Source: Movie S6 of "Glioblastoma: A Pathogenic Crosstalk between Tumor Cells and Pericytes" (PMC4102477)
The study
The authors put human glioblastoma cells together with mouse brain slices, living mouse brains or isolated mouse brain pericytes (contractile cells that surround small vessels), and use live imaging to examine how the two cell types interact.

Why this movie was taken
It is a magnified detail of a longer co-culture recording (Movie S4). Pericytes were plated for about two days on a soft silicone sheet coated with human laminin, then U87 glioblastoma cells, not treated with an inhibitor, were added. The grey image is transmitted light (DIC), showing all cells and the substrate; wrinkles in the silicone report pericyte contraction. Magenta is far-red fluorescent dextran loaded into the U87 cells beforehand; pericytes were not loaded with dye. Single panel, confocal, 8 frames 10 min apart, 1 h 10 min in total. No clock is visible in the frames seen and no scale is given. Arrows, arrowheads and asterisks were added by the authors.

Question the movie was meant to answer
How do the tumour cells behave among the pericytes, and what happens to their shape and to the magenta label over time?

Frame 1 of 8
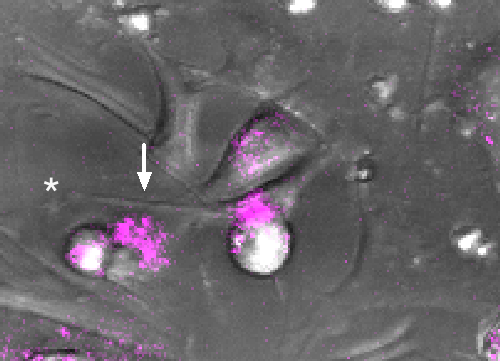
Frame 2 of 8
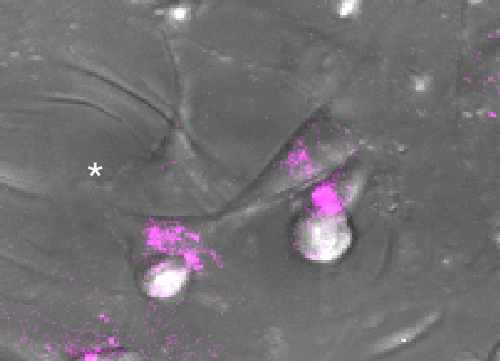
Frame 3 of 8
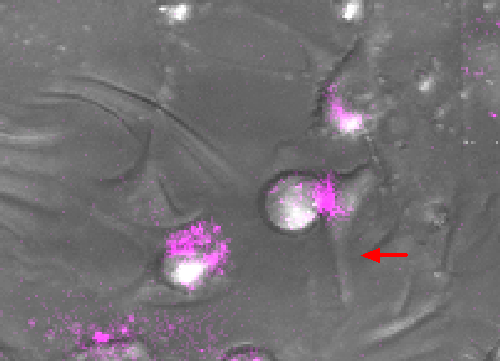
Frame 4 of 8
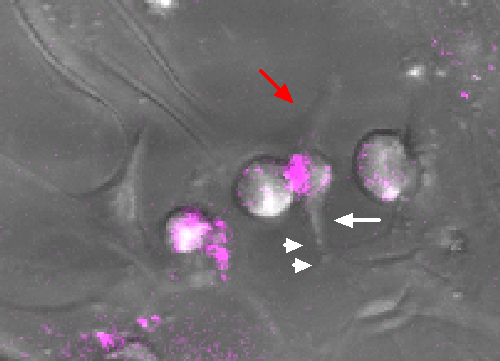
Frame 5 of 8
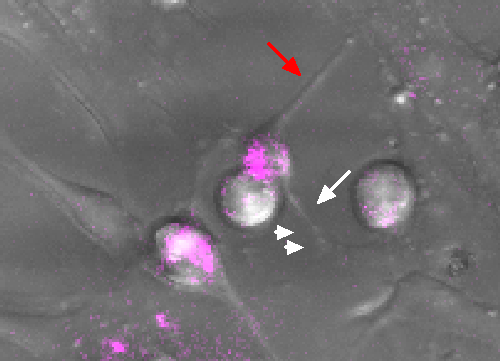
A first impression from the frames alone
Fold collapse may follow release by a labelled cell, rather than relaxation of the unlabelled probable pericyte. Seen: in frames 1-2 the folds meet close to both the unlabelled angular cell and the tapered end of the dextran-bearing cell. By frame 3 that labelled cell has let go and compacted. The folds rearrange at once, weaken from frame 4, and are nearly gone by frames 7-8. Established: wrinkles need balanced traction, so losing one strong anchor can unload a whole set of folds. Inference: the labelled cell may have been one of the main load-bearing partners. It would then be either a contractile tumour cell or a pericyte that acquired dextran before the movie. The notes credit the unlabelled cell; the order of events leaves this alternative open.

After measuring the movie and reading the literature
Substrate wrinkles outlast the labelled cell's release
In one recorded event, a dye-carrying cell let go of a wrinkled rubber sheet but the wrinkles were undiminished or only modestly reduced in the next image and faded over the following ones, so the dyed cell was probably not the main thing holding them, though the cause was not tested.

No test here can say which cell carried the load: there is one event, no force map, no pericyte marker and ten-minute sampling. What can be judged is the order of events, and whether folds fade the same way without a labelled cell.

Wrinkles in a soft silicone sheet show where cells pull. The first reader noticed that the folds meet near a dye-carrying angular cell as well as near an unlabelled one, and suggested that release of the dyed cell emptied the folds. The layout and the release are real. In frames 1-2 the folds run into the region of both cells; by frame 3 the dyed cell is compact and by frame 4 it is round. The folds change direction in the interval of release.

The amount of folding does not fall sharply then. In the main region it is 14.8 percent in frame 2 and 15.0 in frame 3, then 10.9, 3.7, 2.0 and 0.5. In 18 of 18 analysis settings the change across the release lies between +1 and -26 percent, and the largest later loss falls between frames 4 and 5. The parent recording, Movie S4, agrees that frame 3 shows little or no loss (21 to 23 and 27 to 24 percent in two zones) but puts the steepest loss at frame 3 to 4. That interval is when the dyed cell finishes rounding, so it weakens the timing argument and keeps a contributory role open. Other zones also lost folds (49 to 29; 22 to 14) while a distant node stayed constant. By eye, the unlabelled cell becomes a long spindle as the folds vanish.

In Movie S3, pericytes with no tumour cells, a zone checked by eye falls from 38 to 6 percent in about 45 minutes, and 18 of 72 tiles lose at least half by the same screen. Comparable fading therefore does not require a labelled cell to detach.

The source states that U87 cells alone do not deform the sheet and that wrinkles cycle at about 25/40 minutes. It also describes relaxation after tumour extensions retract. Figure 3G-L uses this field but follows another tumour cell. U87 cells do pull on pillars, so zero force cannot be claimed.

Ordinary turnover or relaxation in the unlabelled network is the most likely account, about 60 percent; a substantial anchoring role for the dyed cell is about 18 percent. Seen: the order of events. Untested: the cause and the identity of the cells. This is a fair caution about attribution in one event, not a new phenomenon.

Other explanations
1. Labelled cell as a substantial load-bearing partner, a contractile tumour cell or a pericyte carrying dextran (about 18%). For: tip at the convergence; reorientation at release; steepest loss in the parent zone as rounding finishes; U87 traction known. Against: little or no loss at frame 3 in 18 of 18 settings; U87 alone reported not to deform the sheet, although that does not cover a dextran-carrying pericyte.
2. Indirect tumour effect: contact or retracting extensions change pericyte contraction (about 17%). For: the authors' model, S5 legend, Figure S4 B-C; fold loss extends beyond this spot in S4. Against: S3 shows comparable loss without tumour cells; not separable here.
3. Focus, stage movement or display change (about 5%). For: frame 1 contrast, lateral shift. Against: the distant node holds steady and loss is progressive.
Why the labelled cell rounds (mitosis, detachment, damage) is untested; no division was seen up to about frame 12 of S4, and identity is uncertain later.

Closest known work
Nearest: PMC4102477 (the source; passages and figures opened). Same: wrinkle loss near GBM cells, relaxation after an extension retracts, spontaneous cycling. Different: it credits pericytes and does not discuss the labelled angular cell as an anchor. What is left as new is only an untested attribution in one event.
PMC10177553 (passages opened): review repeating that GBM cells destabilise pericyte wrinkles.
PMC8253861 (passages opened): U87 traction on soft pillars; no pericytes or wrinkles.
PMC10165398 (passages opened): partial loss of adhesion triggers cell rounding; no wrinkle readout.
PMC9010416 (one passage opened): wrinkles as a readout of cell force in A7r5 cells; only a trypsin removal step was returned by my terms.
PMC4384078 (title and opening only): cell-induced deformation of liquid-crystal surfaces.

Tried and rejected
Debris matching for exact drift was weak (correlations about 0.4-0.8) and dark-spot centroids mostly failed. The S6 frame 1 to 2 fold drop was not used because frame 1 has higher contrast and the parent zone shows no such drop. The tile screen also flags 35 of 72 tiles in S4, but I did not check each for labelled cells, so it is not used as a count of cell-free events. Magenta totals in hand boxes fall from about 170,000 to 52,000 between frames 2 and 3, but early boxes include a neighbour and a rounded cell may leave the focal plane, so no label loss is claimed. The unlabelled cell's elongation was judged by eye only. Searches found no direct prior match; they cover titles and abstracts of open papers only.

